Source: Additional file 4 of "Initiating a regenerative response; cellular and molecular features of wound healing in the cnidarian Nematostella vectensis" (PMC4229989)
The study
The authors puncture juvenile polyps of the sea anemone Nematostella vectensis with a glass needle, or cut them in two, follow the healing, and test which genes and signalling pathways take part.

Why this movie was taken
It is part of the basic description of puncture wounds in live animals. The needle passes through ectoderm and endoderm near the aboral end and wounds both sides. The polyp is stained with acridine orange, used as a general counterstain to show structures not visible in transmitted light, and imaged on a confocal microscope with a 488 nm laser. No drug treatment is mentioned. The paper does not explain the separate red and green colours. Single view after a title card; one image every 10 s, about 15 min within the first hour after injury. No printed clock or scale bar in the frames supplied.

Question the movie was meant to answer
What can be seen at and around the injury site of a live animal during the first hour after puncture?

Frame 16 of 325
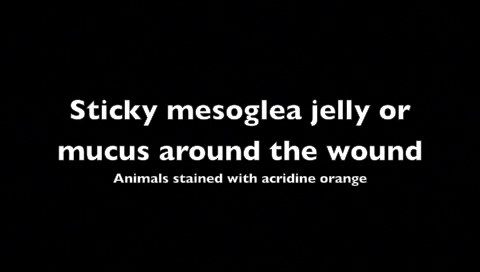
The juvenile *Nematostella* polyp is a hollow tube built from two epithelia, an outer ectoderm and an inner endoderm, bonded to a thin gel of extracellular matrix between them, the mesoglea. The ectoderm carries gland cells that secrete mucus and cnidocytes that fire stinging capsules. The muscle of the body column is endodermal: ring muscle made of epitheliomuscular cells in the wall, and longitudinal parietal and retractor muscles in the mesenteries (PMC4088927). Their contraction against the fluid in the gut cavity gives the body its shape. A needle driven through near the aboral end breaches both layers on both sides, so the polyp must stop leakage, bring the torn epithelial edges together and clear damaged cells. In the jellyfish *Clytia*, epithelial cells crawl across a wound where the basement membrane is intact and switch to an actin purse string where it is damaged (PMC5735930); a puncture tears the matrix too.

This movie probes what gathers at the puncture within the first hour. Acridine orange binds nucleic acids and collects in acidic compartments, and it can also stain some secreted material, so its signal alone will not identify a substance or prove cell death.

No tissue is visible yet, so the state of the wound cannot be judged. The title card proposes sticky "mesoglea jelly or mucus" around it. That wording leaves the source open: matrix exposed or extruded by the tear, or secretion from gland cells, perhaps both.

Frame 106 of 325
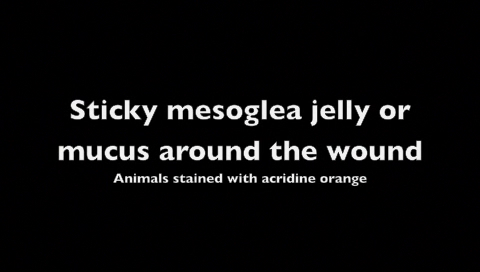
The polyp has still not come into view, so this interval adds nothing about the wound: only the title card is shown, and no biological time can be read from it. Whether the puncture is open, contracting or already plugged remains unknown.

When tissue appears, its behaviour could help separate the two sources named in the title. Mucus discharged by ectodermal gland cells would probably lie on the outer surface, spread or drift in strands, and trap loose cells and debris. Extruded mesoglea would more likely stay continuous with the torn edge, between ectoderm and endoderm. Either material could hold debris at the wound and slow leakage from the gut cavity, and the two may mix, so position and stickiness would be suggestive rather than decisive.

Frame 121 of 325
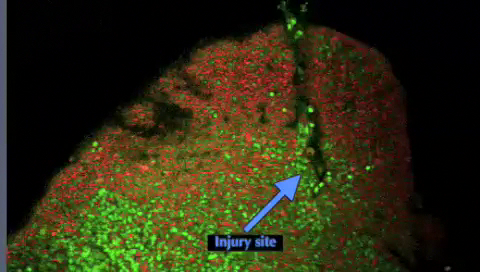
The wounded body wall is now in view, and poorly stained material appears to trail from the puncture. From the labelled injury site, a narrow, dark track crosses the densely stained epithelium and continues past the body outline, carrying bright, rounded bodies along it and at its free end. That overhang suits a strand of mucus or jelly draped over the ectoderm better than a simple tear, although a fold or cleft in a contracted wall could account for the part within the tissue. The bodies are probably loose cells or cell debris held by sticky material; acridine orange cannot say whether they are alive.

No wide-open hole is evident, so the wall may have contracted around the puncture, but one optical plane cannot show that it is sealed. The uneven staining of the surrounding wall may reflect different cells or the depth at which the plane cuts this curved body. Whether the strand is moving or gathering cells cannot yet be judged.

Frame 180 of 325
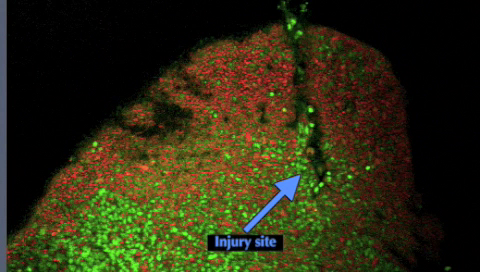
The polyp shows no visible change over this interval. Every rounded body along the dark track, including those at the free end beyond the body outline, keeps its place, as do the cells of the surrounding wall. A live, muscular polyp with loose material hanging in seawater would be expected to shift at least slightly, so this is probably one recorded image held on screen under the label. The stillness therefore should not be read as a sealed wound, a relaxed body wall or a strand firmly stuck to the ectoderm.

The arrangement still fits sticky material holding cells or debris: brightly stained bodies sit within the track and along its margins, and are clustered near the labelled puncture. Whether they were shed by the torn epithelia, trapped from outside or are intact wall cells bordering a fold remains open until the tissue is seen moving.

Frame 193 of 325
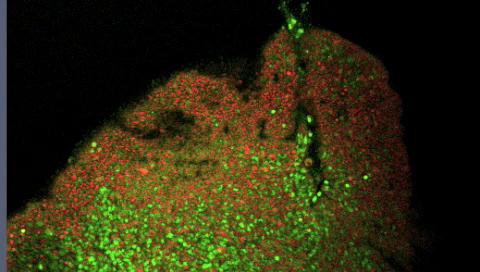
The polyp is alive and contractile: its body wall buckles beside the wound, most likely because muscle in the wall shortens. A shallow dent in the outline deepens little by little, then becomes a deep notch within one recorded interval, with the neighbouring wall drawn into a rounded lobe. A step that quick, 10 s or at most about 20 s, suits muscle contraction better than epithelial cells crawling over matrix. Faint tissue remains in the notch, so part of the wall has probably tilted out of the optical plane rather than been lost.

The deeper cells take no part in this jerk. They and the bodies in the deeper track instead creep inward steadily, by more than the width of one track body in all, while the cluster beyond the body outline does not follow. The wounded tissue is therefore already withdrawing slightly, and the outer bodies are not moving with it. The upper track narrows as stained tissue encroaches on it. Its flanks may be pressing together, or the wall may be shifting beneath a strand of material; closure is not shown.

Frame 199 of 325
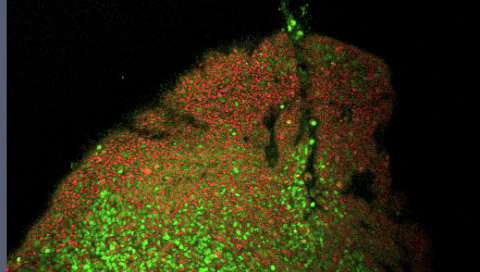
The polyp's body wall keeps contracting and relaxing around the wound, so the deep notch was a passing fold rather than lost tissue. In one step the notch fills almost completely and the wall beside the puncture is smooth again, probably as the wall muscle relaxes and fluid in the gut cavity pushes the wall out. In the next step the opposite flank buckles inward, a dark gap appears within it, and a cleft beside the track lengthens. These gaps are more likely folds, or wall leaving the optical plane, than new tears.

This second movement reaches the wound itself: the deeper track narrows to about half its width. The bodies along it have shifted deeper with the neighbouring tissue, so they appear lodged in the wall or in material attached to it. The cluster at the free end hardly moves while the wall beneath it reshapes and draws inward, so it is unlikely to be fixed tightly to the wall. The narrowing may press the wound edges together, but sealing is not shown.

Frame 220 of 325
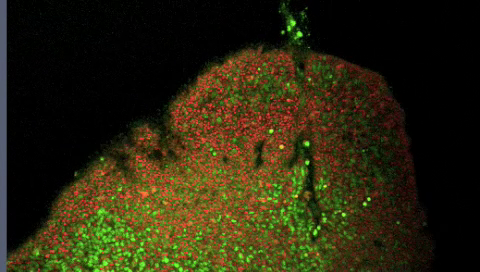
The polyp's wall first relaxes, then the tissue around the wound pulls back as a unit. The buckled flank refills and smooths, so its gap was a fold or wall out of plane. Then the opposite flank abruptly notches again while the whole visible end withdraws inward and the refilled flank bulges outward. That pairing suggests lengthwise muscle contraction against gut fluid, though sliding or tilting of the animal could contribute.

This withdrawal pulls the dark track apart into two structures. The deeper track and its bodies travel inward with the neighbouring cells, as a slit in the wall would. The outer track keeps its place together with the outer cluster while wall cells slip inward past it, so it is probably a strand of poorly stained material lying against the wall from outside. Stained tissue now separates the two, best explained by the wall and its slit moving away from the strand rather than by torn edges meeting. The cluster and strand seem to be held by something outside the animal, and faintly stained material shows between the cluster and the receding wall.

The side cleft shrinks to a slit while the deeper track remains open, so closure is not shown.

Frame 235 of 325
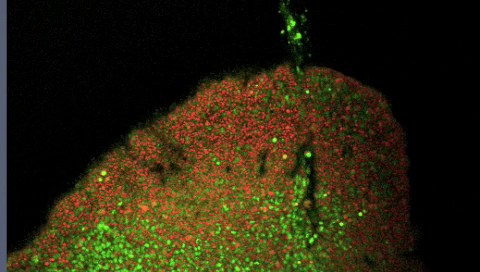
The polyp keeps withdrawing the wounded end, now in small, fairly steady steps rather than a jerk, which suggests sustained shortening of its longitudinal muscle, although sliding or tilting could add to it. Cells near the tip and the bodies in the deeper track retreat by nearly the same distance, so the tissue between them is hardly compressed. The notched flank shallows gradually, then smooths mostly in the last step, again behaving as a reversible fold.

The receding edge of the wall now passes the outer track. What had been a dark line across the epithelium reappears in the same place as a stained strand with small bodies, reaching from the outer cluster to the tip. The wall is therefore uncovering a stationary strand, not stretching one. The material is cohesive enough to keep its shape as tissue slides past, but this does not favour mucus over mesoglea.

The outer track vanishes from the wall because the wall has moved off it, so its loss says nothing about healing. The deeper track, the part that moves with the tissue, stays open with its side slit, so sealing is not shown.

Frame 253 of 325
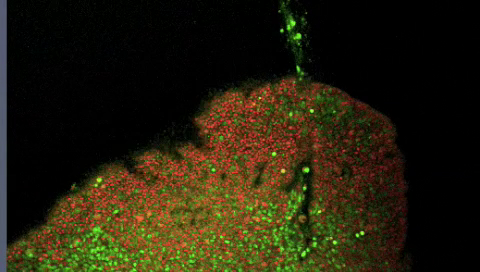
The polyp keeps drawing its wounded end inward, but unevenly. Cells near the tip retreat slightly farther than the bodies in the deeper track, so the tissue between them shortens a little, by about 5%. The whole wounded side moves roughly twice as far as cells on the notched flank. Such unequal movement points to bending or one-sided muscle shortening, perhaps with rolling, rather than simple sliding of the animal.

The notched flank buckles again in two quick steps. First, a poorly stained patch inside the wall fades as a notch opens at the edge. After a quieter spell, a deeper notch forms closer to the tip, leaving an overhanging lobe. This could be a contraction moving along the body, but two folds on one flank do not establish a peristaltic wave.

The outer cluster stays in place, and so does a bright body farther along the strand, which becomes clearer as the wall slips back past it. This again fits a strand that was already in place and is being uncovered. The deeper track and side slit still travel with the wall and stay open, so sealing remains unproven.

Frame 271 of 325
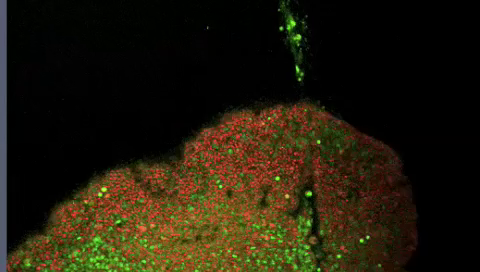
The polyp keeps pulling in its wounded end, and deformation of the body wall now shows that local muscle shortening contributes, not just sliding of the whole animal. Cells near the tip retreat well beyond a bright pair farther down the flank with less buckling, bringing the two groups closer lengthwise as that flank bulges outward, mostly in the last step. This fits longitudinal contraction against trapped gut fluid, with tilting as a possible contributor.

The opposite flank's overhanging notch fills, stays smooth briefly, then buckles again more shallowly, another reversible fold.

The outer cluster and every bright body along its strand stay put as the wall slides off the last of them, leaving an almost unstained gap at the tip. The brightly stained part of the strand probably just ends there, with a thin, weakly stained tail beyond it; a break cannot be excluded. Nothing recoils, so a stretched tether is unlikely. Bodies in the deeper track still travel with the tissue, and the track and its side slit remain open, so sealing is still unproven.

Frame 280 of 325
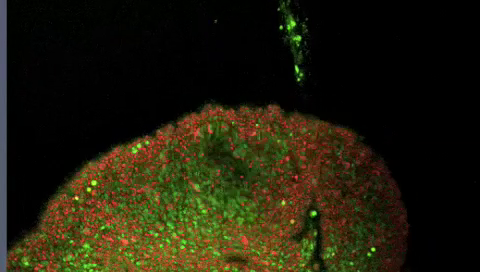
The polyp's notched flank refills and swells into a smooth dome while the opposite flank draws in. Gut fluid shifting as muscle relaxes on one side and shortens on the other would explain this, although rolling of the body probably contributes. Little happens at first, then the flank pushes out in two larger steps.

In the last step the dense, dotted epithelium is reduced to a rim around elongated, differently stained cells and a dark patch. The wall has probably bulged or rolled so that the optical plane cuts beneath its surface. The patch could be mesoglea, gut space or a fold, and is not evidence of a new wound.

The bright body in the deeper track retreats farther than the tip, so the earlier shortening near the tip has partly reversed or the tissue has rolled. Faint bodies briefly appear outside the wall near the tip; shedding is possible but unproven. The outer cluster stays put, still separated from the wall. The deeper track and side slit remain open.

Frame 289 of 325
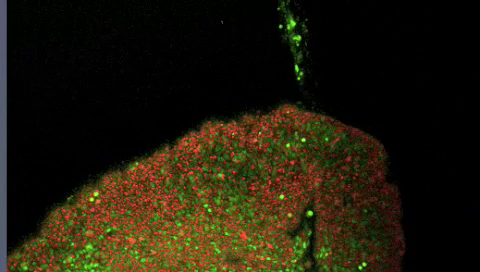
The polyp's domed flank flattens as the tip nearest the strand pushes outward into a low peak, while the opposite flank draws in and, in the last step, notches slightly. The dome and peak probably trade places as muscle tone and gut fluid shift, with the body rolling as well. Bright bodies on the flattening flank reach its edge and dim, while others come into view near the tip, as expected if surface cells turn out of and into the optical plane.

Most of the flattening comes first. The dark patch then fades in two steps as dense, dotted epithelium replaces it, supporting a plane cutting beneath the surface rather than tissue loss.

The bright body in the deeper track barely moves, so this reshaping is mostly local to the outer wall. The outer cluster also stays put, and faint specks lie in the narrowed gap, so some thin material may still link it to the wall. The track and side slit remain open; sealing is still not shown.

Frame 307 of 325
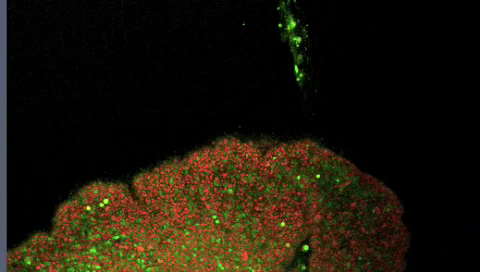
The polyp contracts again, drawing in its wounded end as the flanks pleat like an accordion. Shortening of the longitudinal muscles, which in this species run in the endodermal mesenteries (PMC4088927), would do this, because the outer wall must crumple as the body column shortens.

The tip moves first: it retreats faster than the bright body in the deeper track while a cleft slowly deepens beside it, so the intervening tissue is probably compressed. In the last two steps the deeper body retreats faster and catches up. At the same time the far flank abruptly creases and its bright bodies swing onto a rounded lobe, although they retreat much less than the wound region. Such unequal movement supports deformation, not simply sliding. Faint tissue across the cleft near the tip suggests a fold partly outside the optical plane.

The outer cluster stays put while its gap from the wall widens. With no visible pull on it, any remaining thread must be slack or very compliant. The deeper track remains open where visible, but much of it has left view, so sealing cannot be judged.

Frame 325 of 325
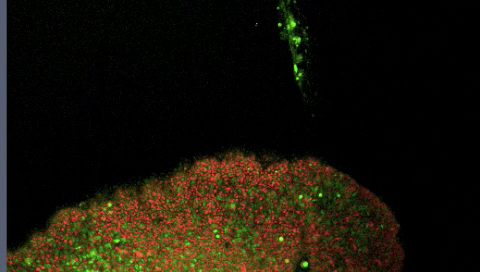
The polyp's contraction dies away and its body wall settles. The wound region and the body in the deeper track retreat together by similar amounts, quickly at first and then barely at all, so the tissue between them is no longer shortening and sliding may contribute. The far flank's deep crease shallows and then opens out, while its bright bodies mostly vanish at the edge, probably by rolling out of the optical plane. Fine scallops remain along the wall, and the small notch near the tip persists, as expected if the outer epithelium is still slackly pleated.

The outer cluster stays fixed while a loose speck in the water drifts past, which supports adhesion to something outside the animal. Its thin, speck-bearing tail also keeps its place, without following the wall or recoiling. The wall has therefore moved clear of a strand that is no longer visibly connected to it, though an unstained link could remain.

The movie thus shows cohesive, debris-holding material that first lay against the wounded wall and was left in place as the wall withdrew. It does not show that material being extruded from the puncture, distinguish mucus from mesoglea, or show sealing; the deeper track is still dark where visible.

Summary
The polyp is a fluid-filled, two-layered tube whose endodermal muscles change its shape by pulling against gut fluid. A needle through the aboral wall probably left a path for cells, matrix and secretion to escape. After the title and a held image, frames 181–325 show only 48 different images. At one per 10 s they span about 8 min; they span the stated 15 min only if some images were left out, so event times below are given as frames.

At the start, a dark track with bright bodies runs along the wall into material outside it. One flank folds and refills within two image steps (193–199). As the wounded end withdraws, the track separates into two parts: a deeper slit that moves with the wall, and an outer stretch that stays still with the outer cluster (199–220). The retreating edge then uncovers this outer stretch as a strand (220–253) and passes its last bright bodies (about 263–271). One flank bulges (280), the wall pleats in another contraction (307), then settles (325). Muscle shortening contributes, though sliding and rolling of the animal probably do too.

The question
The movie answers partly. It shows a narrow slit at the labelled injury site with rounded bodies in it, and cohesive material carrying similar bodies that lies against the wall and extends beyond the body outline (121, 180). The material hardly moves while the wall slides off it (199–271), so it is held by something outside the animal, perhaps the mounting surface, and is not firmly attached to the wall. The outer dark track leaves the wall because the strand is left behind, not because torn edges visibly meet. The deeper slit, narrowed briefly (199), is open again by 220–235 and still dark at the end where visible. In the paper's companion movie of the first hour, a hole in the wounded end is likewise still visible late on. The material behaves as if sticky, but acridine orange cannot tell mucus from mesoglea, or living cells from debris. One optical plane cannot show sealing, and much of the slit finally leaves view.

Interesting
First, the only wound feature that travels with the tissue, the deeper slit, does not visibly close while the wall around it contracts and relaxes. Closure probably takes longer than this recording. Confidence is moderate, because one plane could miss closure at another depth. Fast z-stacks with a membrane label, plus dye injected into the gut to detect leakage, would test it.

Second, the strand keeps its place and shape as the wall withdraws, and its thin tail at frame 325 reaches about where the wall edge lay near 280–290. It therefore behaves as a soft, adhesive deposit left behind, with no sign of a stretched elastic tether. Confidence is high that it is stationary and low about where it came from: it may have left the puncture before recording began, or been secreted by nearby ectoderm. Lectin staining for mucus and labelled collagen or laminin for mesoglea could identify it; gentle flow could test its mechanics.

Third, contractions repeatedly deform the wound region (193–325). They might press its edges together, but they also pull the wound away from the sticky material. Confidence is moderate for contraction and low for a role in healing. Comparing closure and retained material with and without a muscle relaxant such as magnesium chloride, alongside uninjured polyps, would test it.

